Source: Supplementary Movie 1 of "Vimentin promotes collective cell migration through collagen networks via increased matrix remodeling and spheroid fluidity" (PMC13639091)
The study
The authors make spheroids of mouse embryonic fibroblasts with or without vimentin, an intermediate filament protein of the cytoskeleton, embed them in collagen I gels, and test how vimentin affects the behaviour of the spheroids and of the collagen around them.

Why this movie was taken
It is part of the basic description of the spheroids and shows the wild-type (Vim+/+) condition; a companion movie shows a vimentin-null spheroid. Cells were grown for 48 h in non-adhesive microwells to form a spheroid (typically 100-200 µm across), then embedded in 1.5 mg/ml collagen. Single panel, greyscale, widefield phase contrast with a 10x objective; there is no fluorescent marker. The spheroid is the dark round body near the centre of the first frame, and the mottled grey around it is the collagen gel. The movie runs from 3 to 42 h after seeding in 160 frames, so roughly 15 min apart if evenly spaced. No clock is printed. Scale bar 100 µm.

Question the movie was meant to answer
What do a wild-type fibroblast spheroid and its cells do over time in a 3D collagen gel, if anything, and when and where?

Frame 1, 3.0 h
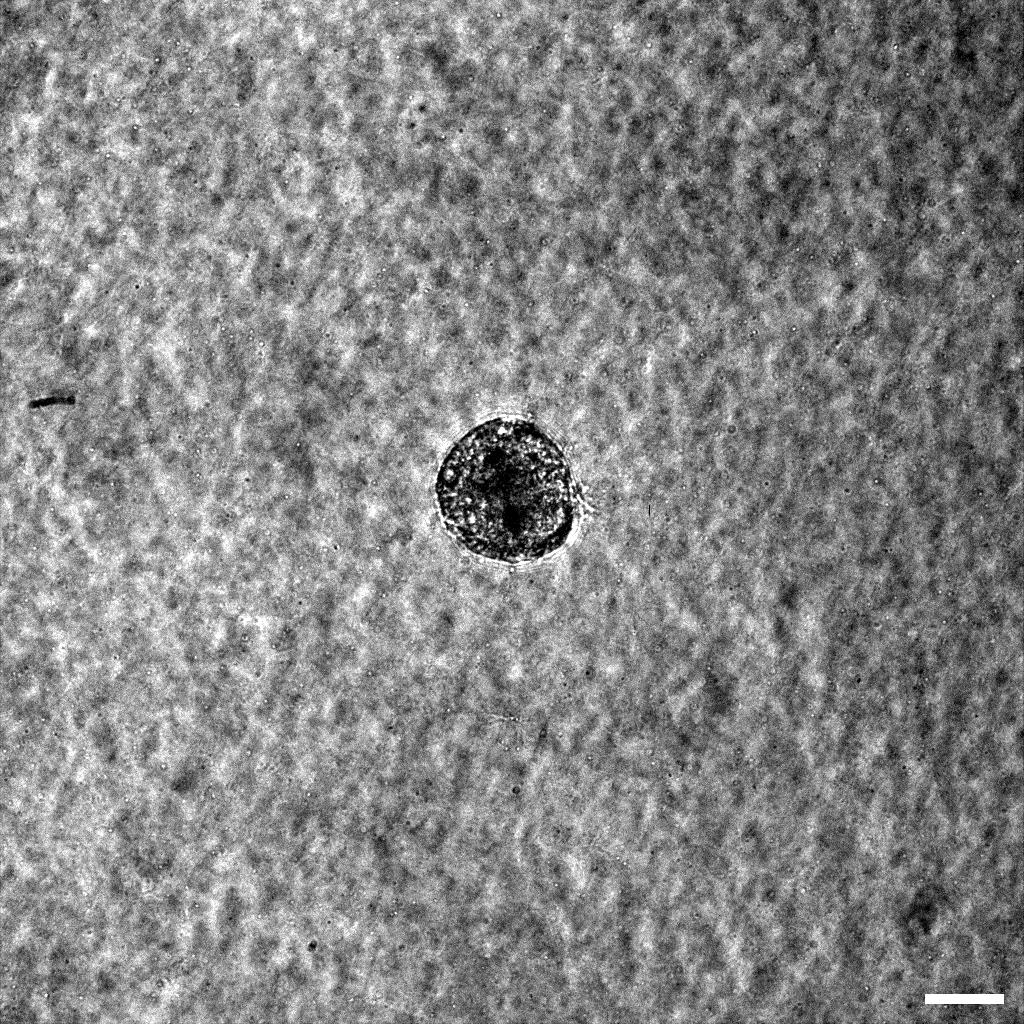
Several hundred or more mouse fibroblasts, probably, have been packed into a compact ball by cell-cell adhesion and actomyosin tension, then moved from a well they could not grip into a collagen I network that they can. In other 3D cultures, fibroblasts bind collagen through integrins, pull on the fibres with actomyosin, extend protrusions between them, and may crawl out, sometimes cutting fibres with proteases. These cells carry vimentin, whose filaments are known to cushion the nucleus, resist large deformation and interact with actin and microtubules. The movie tests whether such cells stay together, remodel the gel or invade it, and serves as the reference for the vimentin-null spheroid.

At 3 h the aggregate is still cohesive: it is nearly round, about 170-180 µm across, with a smooth boundary over most of its surface. It is dark because many cell layers scatter light, so its interior, including any dead core, cannot be read. On one flank a few short, fine projections reach some 20-30 µm into the gel, perhaps the first protrusions, though loosely attached cells or debris would look similar. No separate cells lie in the surrounding collagen, and its mottled texture shows no clear radial alignment, so any traction has not yet visibly reorganised it.

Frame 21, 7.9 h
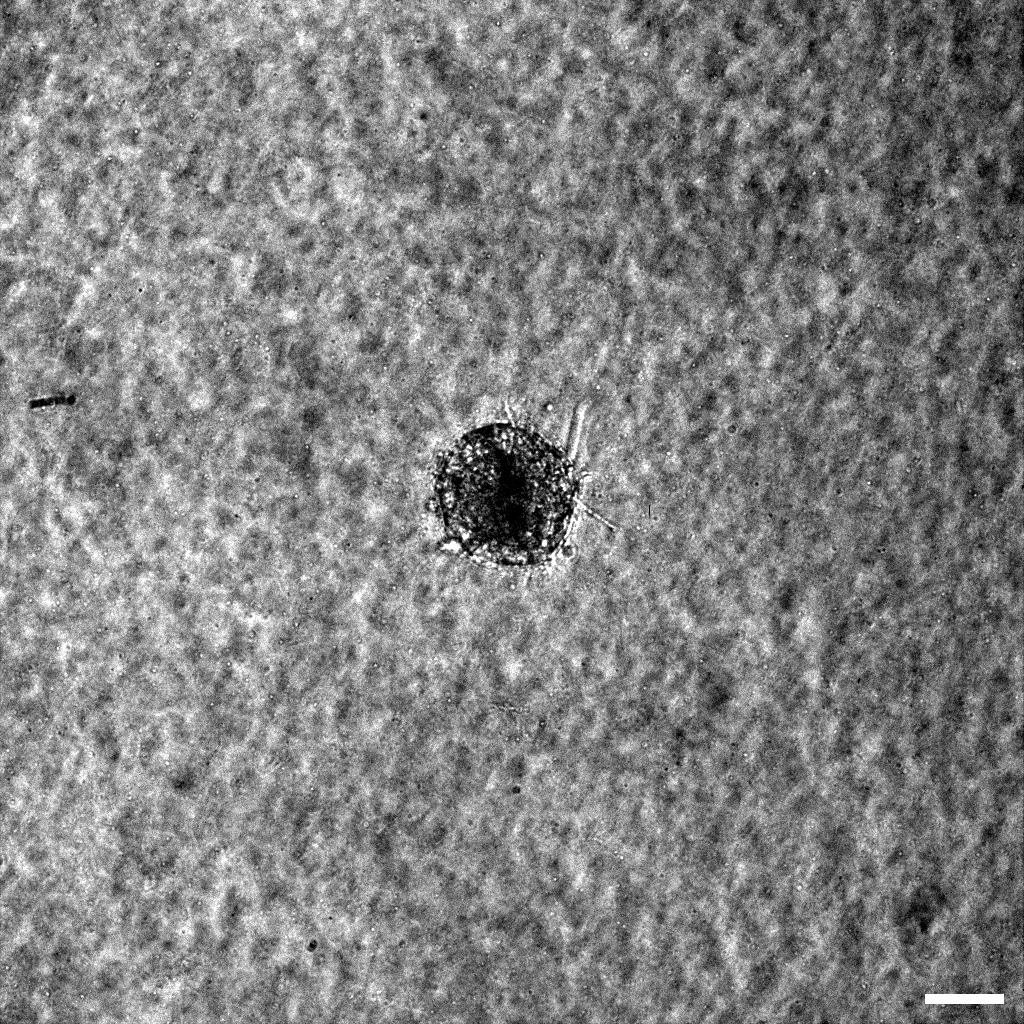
The surface fibroblasts have begun to probe the collagen and to pull on it. The projections seen at 3 h on one flank now look like real protrusions rather than debris, because that flank is where longer processes grow: two thin, straight processes reach roughly 50-60 µm into the gel by 5.5 h. Over the next hours they lengthen, shorten or are replaced, and by 7.9 h thicker, nearly parallel processes extend about 60-70 µm from the adjacent shoulder, while short spikes roughen other parts of the rim.

The gel itself is already moving. Its mottled texture shifts toward the spheroid from every side, about 2 µm by 5.5 h and 4-5 µm by 7.9 h, almost as much 600 µm away as nearby, so cell traction probably travels far through linked fibres. In other collagen gels, fibroblasts contract the matrix by extending and retracting processes on the spot, without migrating (PMC2764386). Actin assembly and microtubules probably drive the extension here, with integrins gripping fibres at the tips; the turnover suggests that some grips fail. Vimentin may help stabilise the processes, but nothing here shows it. The body keeps its size and roundness, and no cell has clearly detached, so cohesion still dominates.

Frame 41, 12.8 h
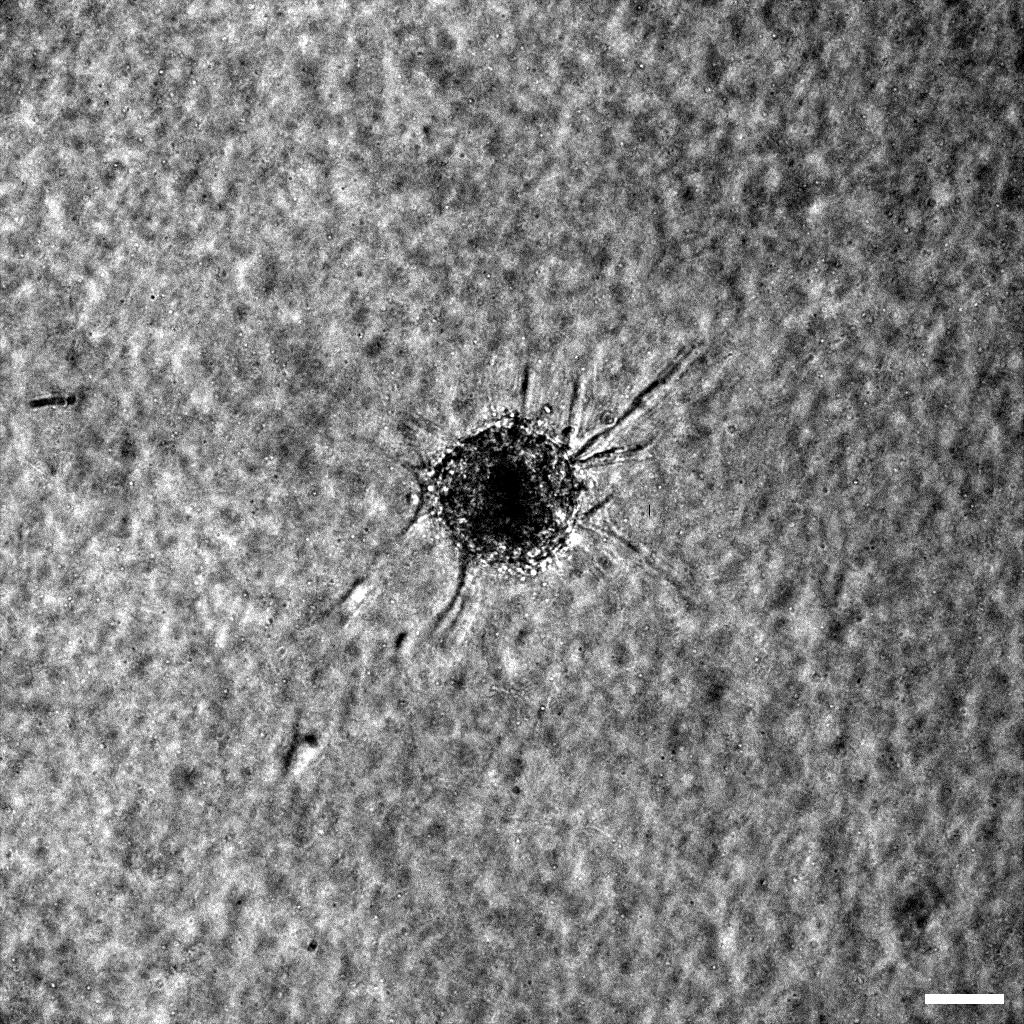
Fibroblasts have switched from probing to invading, and individual cells now break away. The first leave from the flank opposite the earliest long processes, where a bright bulge marked the rim at 7.9 h, so early protrusion did not predict first escape. Two elongated cells emerge there by 8.6 h and are clearly separate by 10.4 h. The leader, if I track it correctly, advances about 30-35 µm/h until 11.1 h with a long process ahead, then about 100-120 µm/h as it shortens, ending some 300 µm from the rim. This fits front adhesions holding while the rear releases and actomyosin pulls the body and nucleus forward. Its neighbour nearly stalls after 11.1 h, perhaps for lack of grip or space.

Elsewhere, processes now radiate from much of the rim, the longest about 200 µm, so some are probably whole cells leaving while still attached. As they spread, the gel is drawn in faster: it has moved about 12 µm toward the spheroid on all sides, at roughly 1.5 µm/h since 7.9 h. So cells travel outward while pulling their substrate inward. The core keeps its size, so few cells have left. Single fibres and any tracks left by departed cells are not resolved.

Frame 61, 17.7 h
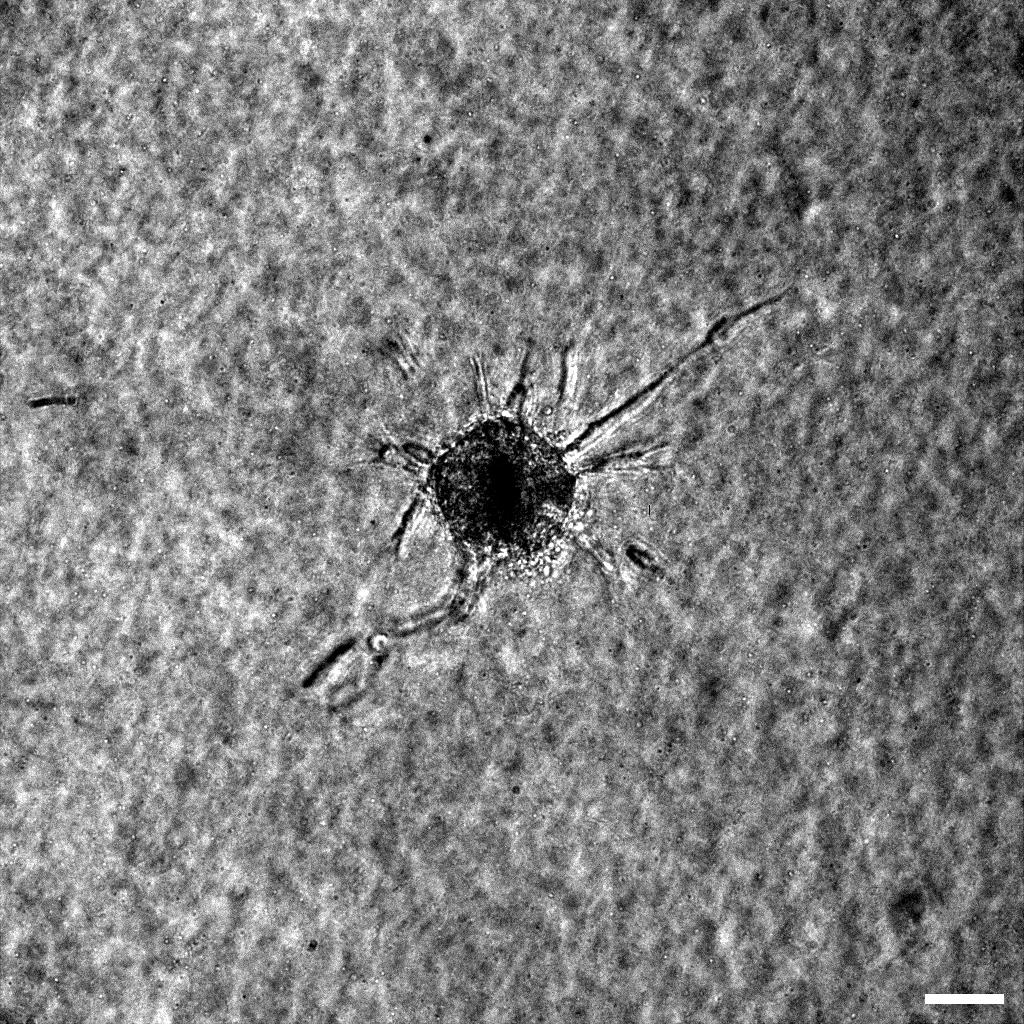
Invasion now comes from most of the rim, but it is reversible. The leader lengthens outward between 13.5 and 16.0 h with little net advance, then reverses: its outer process shortens at 16.2 h, it stretches toward the core by 16.5 h while its body still holds, and by 17.0 h it lies about 80 µm nearer the core. The stretched intermediate makes this probably the same cell, gripping inward before its front lets go, perhaps along its own track.

A strand from the core curves toward these cells and by 17.7 h reaches or overlaps them. Followers may be using aligned collagen, or contact with the escaped cells. On the flank of early protrusion, a process with a body-like swelling reaches some 350 µm beyond the rim, then draws back slightly after 17.0 h; it may be a cell trailing a long tail, or cells in file. Nearby, a stretched cell separates from the rim by about 15 h and shortens by 17.5 h.

The gel keeps flowing in, now about 18 µm on every side, so the leader's much larger retreat is its own movement and not the collagen carrying it. The core stays about the same size, so most cells still cohere.

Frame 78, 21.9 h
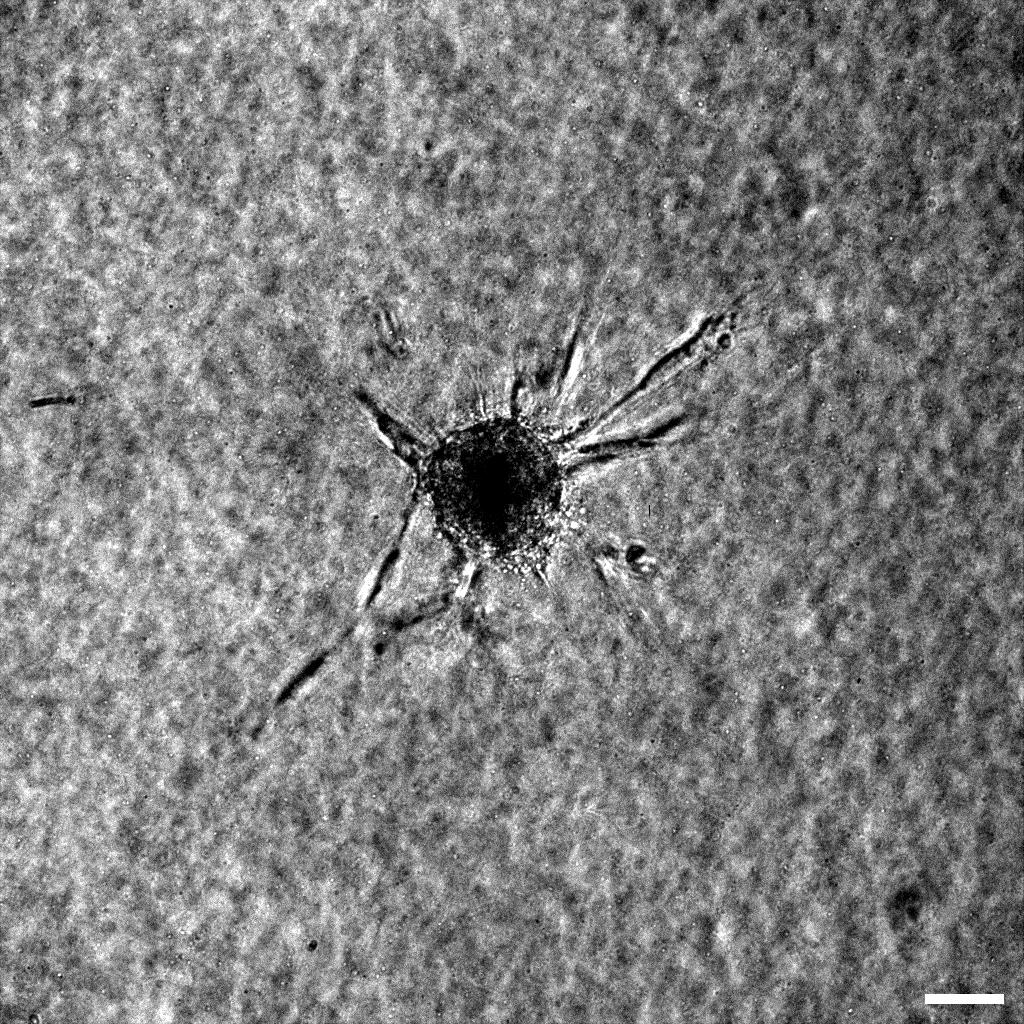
Invasion has slowed to a contest between advance and retreat, and the routes outward are being rearranged. The farthest front on the early-protrusion flank mostly collapses by 18.2-18.5 h and then holds roughly 230-260 µm from the rim, thick and edged with small round beads. It probably lost its leading grip and retracted; the beads could be blebs or shed fragments. A neighbouring process thickens, as if a cell body were moving into it.

On the opposite flank, the leader creeps outward only about 10 µm/h, putting out a thin new front. Its companion's faint outline withdraws by 19.7 h and the curved strand loosens, while a straight process from another part of the rim lengthens and by 21.9 h lines up with the leader's rear. Collagen tensed by the leader may guide it, though fibres are not resolved.

The cell that had separated near the rim becomes lobed at 18.5-18.9 h, is a single sphere by 19.2 h and stays put, without separated daughters; lost adhesion or death fits better than ordinary mitosis. Slower invasion does not mean slack cells: the gel is still drawn in at about 1.3 µm/h, to some 24 µm in total, so traction continues while fronts slip. The core remains cohesive.

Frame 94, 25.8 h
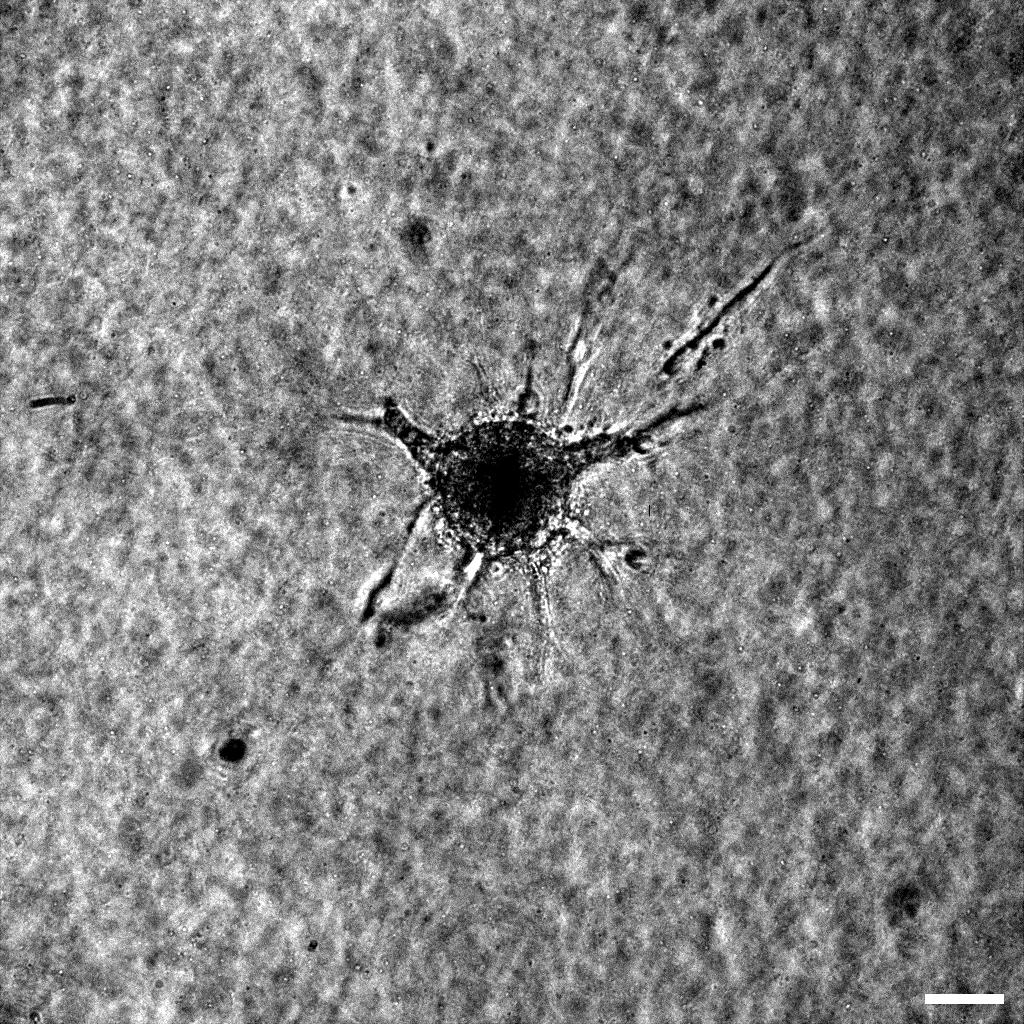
Fibroblasts at the rim are now dividing while others detach. At three sites an elongated cell rounds for roughly 15-60 min, splits into two touching bodies and respreads. Near the early-protrusion flank one is round at 23.1-23.4 h, two-lobed at 23.6 h and two bodies in file by 24.6 h. On another side one is round at 24.1 h and cleaved at 24.3 h. Inside the second process on the early-protrusion flank, a round body at 24.6-24.8 h is a pair by 25.1-25.3 h. Pairs lying in line with the mother cell suit division along its long axis, as reported for cells in collagen (PMC4872764), and the third pair helps to make that process a thick, multicellular strand.

Beside it, the long process breaks from the core between 24.1 and 24.6 h and becomes a free, elongated cell, its tip about 400 µm from the rim. Rear release under actomyosin tension fits, with the beads around its trailing part probably being shed cytoplasm.

The opposite leader shortens and advances, becomes pear-shaped by 23.6-23.8 h and round from 24.8 h, some 390 µm out, without visible daughters; loss of grip or stress could explain this. The gel's inward creep slows, reaching about 27 µm. The core remains cohesive.

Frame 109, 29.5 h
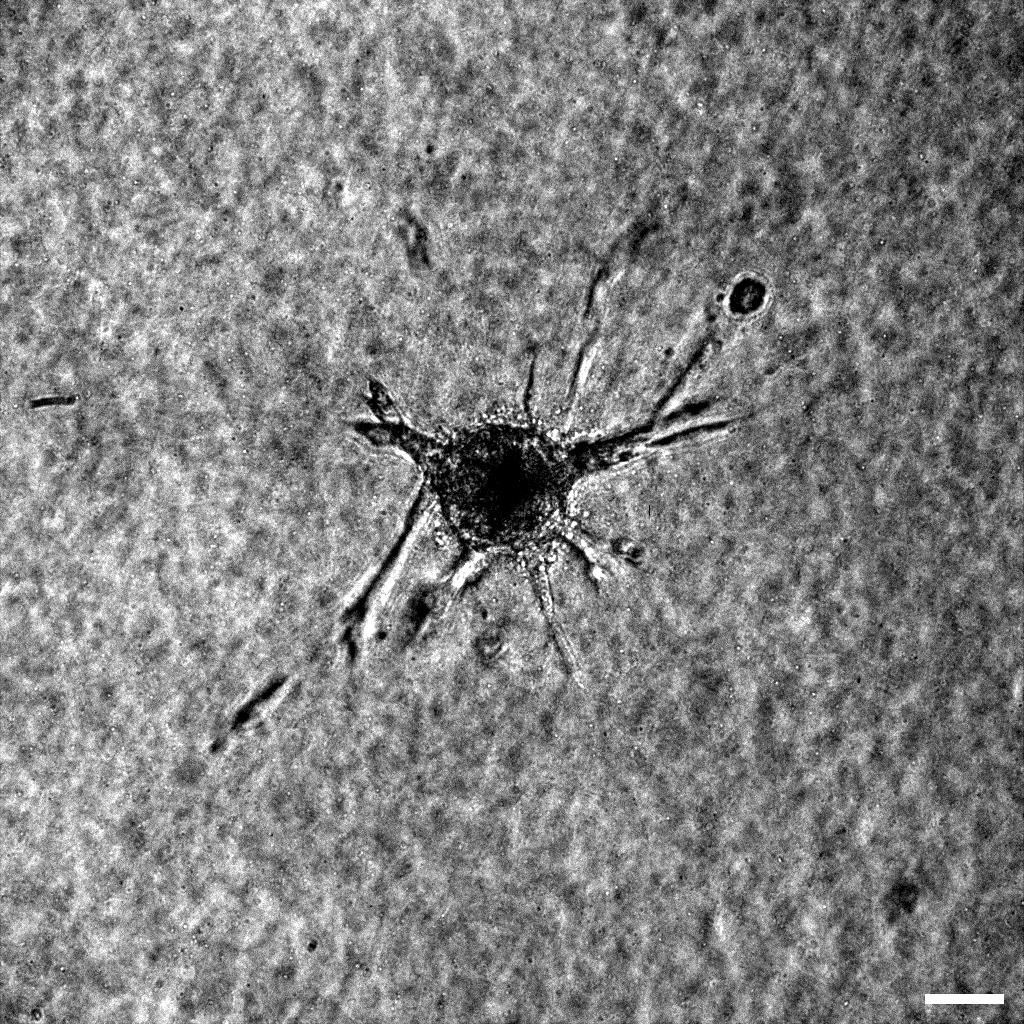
Rounding proves reversible for the opposite leader, so it was not death. After nearly two hours round, it draws out toward the core at 27.0 h, while a faint patch ahead may be an out-of-focus front; by 27.8 h it is elongated with a process outward too. Its body ends some 60 µm nearer the core than at 25.8 h, far more than the 3 µm or so by which the gel moved in, so the cell moved itself, probably by actomyosin pulling on inward adhesions. The process from the core lengthens toward it, narrowing the gap to roughly 80 µm.

On the early-protrusion flank, the freed cell pulls in its rear, shortens by 29.0 h and is round by 29.2-29.5 h, about 300 µm from the rim. Mitotic entry or lost grip could explain this. As it vacates its path, the neighbouring strand sends a process along it by 28.3 h, consistent with track reuse. That strand, where a division was seen near 25 h, splits into several tips.

A cell at the rim compacts at 28.5-29.0 h and re-extends by 29.2 h. The divisions seen earlier were about as brief, so this could be another, but no daughter pair is resolved. The core stays cohesive.

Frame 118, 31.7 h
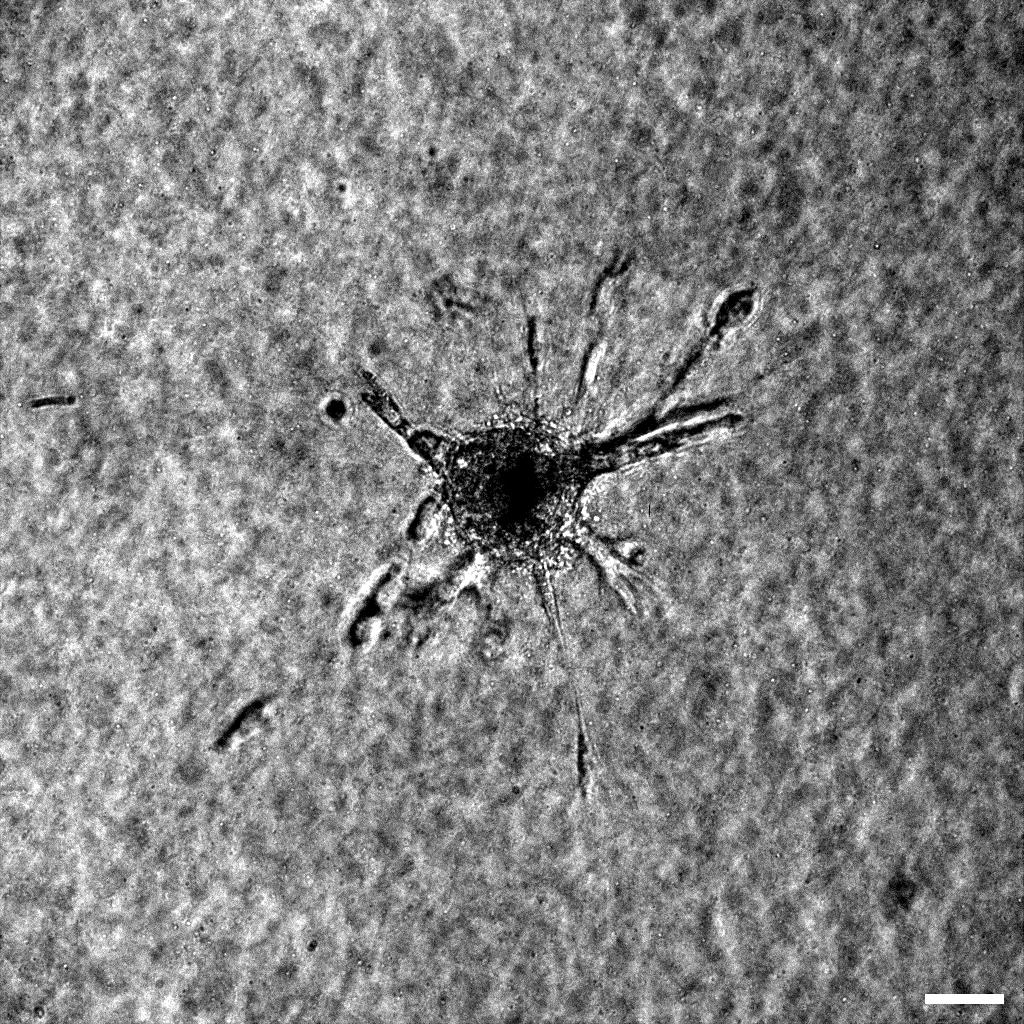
Fibroblasts are escaping at several points, and attachment to the core is giving way. The long process facing the leader stays continuous until 31.5 h, then by 31.7 h is an elongated outer body plus a rounded piece at the rim. Rear detachment or separation of cells in file fits. The leader has mainly drawn in its rear, so the two have not joined. The rim cell that compacted near 29 h also leaves: it stretches outward and its rear lets go of the core at 30.2-30.5 h.

On another side, a process extends its tip about 140 µm (roughly 70 µm/h) and carries a slender, probable cell body some 250 µm out, with a fine tail or track behind. The freed cell that rounded at 29.5 h becomes pear-shaped by 30.0 h with no daughters, and its short inward tail nearly meets the process that the strand sent along this path; this could be renewed grip or a tether.

By 31.5 h a round body lies near a vanished strand prong, perhaps that cell after losing grip. The core shifts about 10-15 µm toward the thickening strands, mostly before the break, suggesting unbalanced traction rather than recoil. The gel has moved in some 32 µm.

